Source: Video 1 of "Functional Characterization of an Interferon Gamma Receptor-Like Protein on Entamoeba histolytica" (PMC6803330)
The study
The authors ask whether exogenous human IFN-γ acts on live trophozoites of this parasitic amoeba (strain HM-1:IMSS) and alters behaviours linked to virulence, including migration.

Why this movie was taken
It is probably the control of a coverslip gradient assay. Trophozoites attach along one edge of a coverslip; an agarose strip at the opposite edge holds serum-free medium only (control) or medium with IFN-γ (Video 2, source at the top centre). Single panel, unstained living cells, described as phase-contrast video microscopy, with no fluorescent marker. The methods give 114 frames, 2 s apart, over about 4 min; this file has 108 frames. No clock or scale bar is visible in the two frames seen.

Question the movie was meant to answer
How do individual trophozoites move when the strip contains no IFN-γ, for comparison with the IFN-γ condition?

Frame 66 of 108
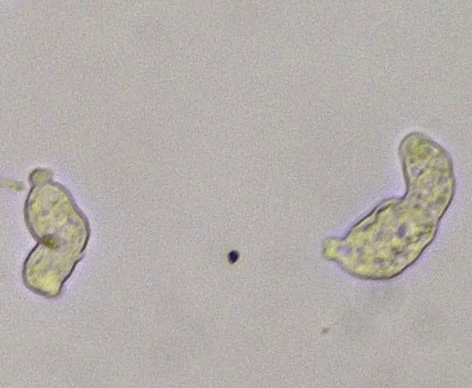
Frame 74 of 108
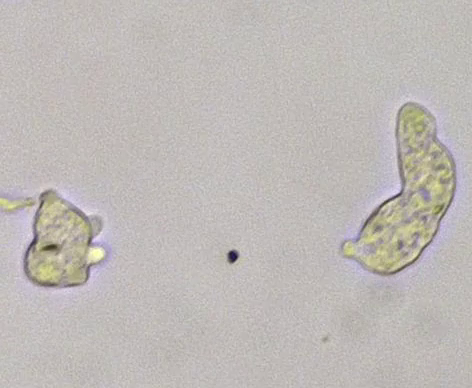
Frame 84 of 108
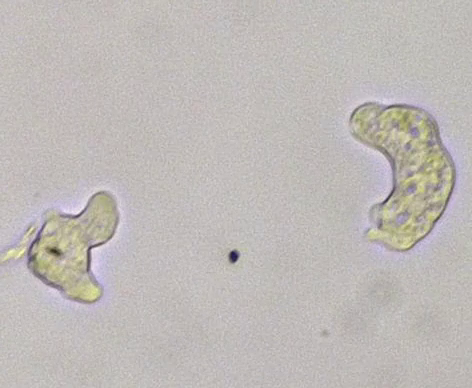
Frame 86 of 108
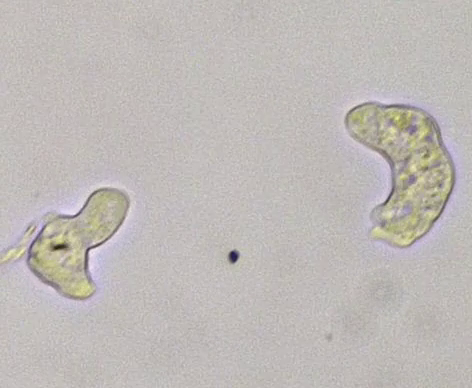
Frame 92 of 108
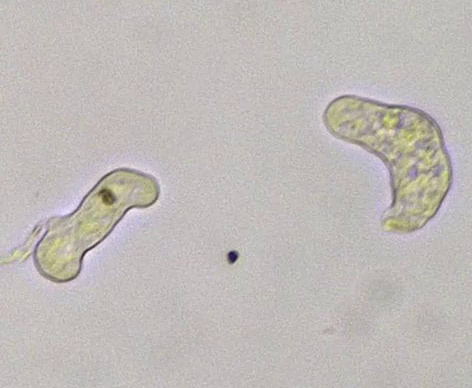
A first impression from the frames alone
The old uroid knob survives the reversal and seems to slide along the flank into the new rear. Seen: the pinched knob at the rear (66-74) does not vanish when the neighbouring flank becomes the front. It stays as a small pale bump on the flank (77-96), ends up beside the rounded remnant of the rival lobe, and merges into the wrinkled pale rear (98-108). The near end of the strand stays beside this bump throughout, not beside the rounded end that first looks like the rear. Earlier, the ragged first uroid (22-31) likewise persists as a stub (34-54) and seems to be taken into the second uroid (56-59). Established: the uroid of this amoeba collects actomyosin and capped surface material. Inference: the uroid may be a lasting domain that is moved to each new rear rather than dismantled and rebuilt, so a cell could reverse while keeping one rear identity. The notes treated reversal as a new front and did not follow the knob's continuity.

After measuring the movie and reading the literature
Amoeba's old tail often joins its new tail
In 5 of 7 tail changes seen in five amoebae, the remnant of the old tail stayed visible and ended up in the new tail; in the one turn that was measured it did not travel there, but stayed almost still over the glass while the back end shrank up to it.

An amoeba that turns sharply must do something with its old tail. The first reader proposed that the tail knob survives a reversal, slides along the flank and becomes the new tail, perhaps as a lasting domain. No label marks the surface in these movies, so what the remnant is made of, and what moves it, is untested.

The continuity is largely seen. In the small trophozoite one knob is followed in every frame from 60 to 87. The raised bump flattens from about 8 px to under 2 px by frame 88, earlier than reported. A pale, weakly rimmed stretch of outline remains at that place and joins the wrinkled rear by 98-108. Its identity after frame 88 rests on position alone, because the strand lies beside it and new fronts are pale too.

The sliding is true only relative to the cell. During frames 84-97 the patch keeps its place along the travel axis within about 5 px, while the front advances 76 px. The back end then retracts up to it: the outline distance falls from 80 to 9 px by frame 108. A notch on the opposite flank, never part of a tail, is equally still. The stage did not drift.

Across both movies the old remnant enters the new tail in 5 of 7 events in five cells, one of them marked only by an adhering particle. One event is ambiguous. One goes against: the large cell loses its bead-bearing tail neck, becomes smooth there, and forms a new bump elsewhere that becomes its next knob. In another counted event the new tail is a merger of the old stub with a former dome.

Stillness over the glass is less general. It was measured once and is suggested in one more turn by hand-read positions. Two tail spikes in the companion movie move about 38 px in 7 frames and 79 px in 10 (hand-read). Passive gathering of surface at a retracting rear remains the best explanation, at about even odds. It matches marked membrane in Dictyostelium, but Amoeba proteus membrane behaves differently. A kept tail domain and an adhesive tether are not excluded.

The source paper uses these movies for migration speed (Fig. 8, supplement). Stable rears are known in turning neutrophils, and tails of this species as sites of capping and release. What is left as new is a tail remnant followed through turns here: a modest new case. Beads or bleached marks on tail and flank in the same turning cell would decide.

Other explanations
(a) Lasting tail domain that is kept and dictates where the rear forms (about 20%). For: 5 of 7 events keep the remnant; rival lobes retract towards it; the sm003 spikes travel with the cell, as a kept domain would. Against: the large cell loses one knob and builds another elsewhere; the small cell's second tail is tipped by a former dome; no transport in the measured turn.
(b) Old tail held to the glass by adhesion or by the strand (about 20%). For: strand lies beside the patch through the turn; patch nearly still; bead at the large cell's tail. Against: strand shifts and rotates with the cell; the strand-free flank is equally still; sm003 spikes move.
(c) Knob dismantled and an unrelated pale rear forms at the same place (about 8%). For: bump is 1.8 px by frame 88, and pale rim is not specific to tails. Against: pale outline continuous in position 84-97; the two sm003 spikes do not disappear.
(d) Drift, splice or focus artefact (<2%): bead fixed, no frame repeats.

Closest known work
Nearest: PMC5636814 (opened), Dictyostelium: marked membrane does not move over the substratum as cells advance; beads cited as staying put and collecting at the rear. Same: surface still over the ground and gathered at the rear. Left as new here: a visible old tail remnant followed through sharp turns into the next tail, in another species, unlabelled, 5 of 7 events.
PMC8595366 (opened): polarised neutrophils often steer the old front in a U-turn; myosin II makes the rear refractory. Same: stable rear. Differs: no tail remnant followed into a new rear.
PMC3071361 (opened): E. histolytica uropod composition, capping and release; passages read do not follow a tail through a turn.
PMC9986612 (opened): Amoeba proteus membrane moves with the cell, mitochondria near it almost stationary; speaks against general stillness of membrane.
PMC12849310 (opened): detached Dictyostelium show cortical retrograde flow, but surface particles do not move.
PMC7465517 (opened): polarity memory that requires myosin II in the cortex. PMC11302856, PMC10217974, PMC6117912 (opened): E. histolytica tails described, not followed through reversals in the passages read.

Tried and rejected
A colour/darkness mask joined the strand to the cell, so a larger opening was used from frame 78 and the rim sampled along it. The bump-apex tracker jumps to other outline after frame 88 and is not used there. The pale-patch centroid in frames 68-78 is pulled right of the knob and is not used. Rim paleness alone rejected as a tail marker: new hyaline fronts are also pale. 'Stationary over the glass' rejected as a general rule: the two sm003 spikes read by hand move.

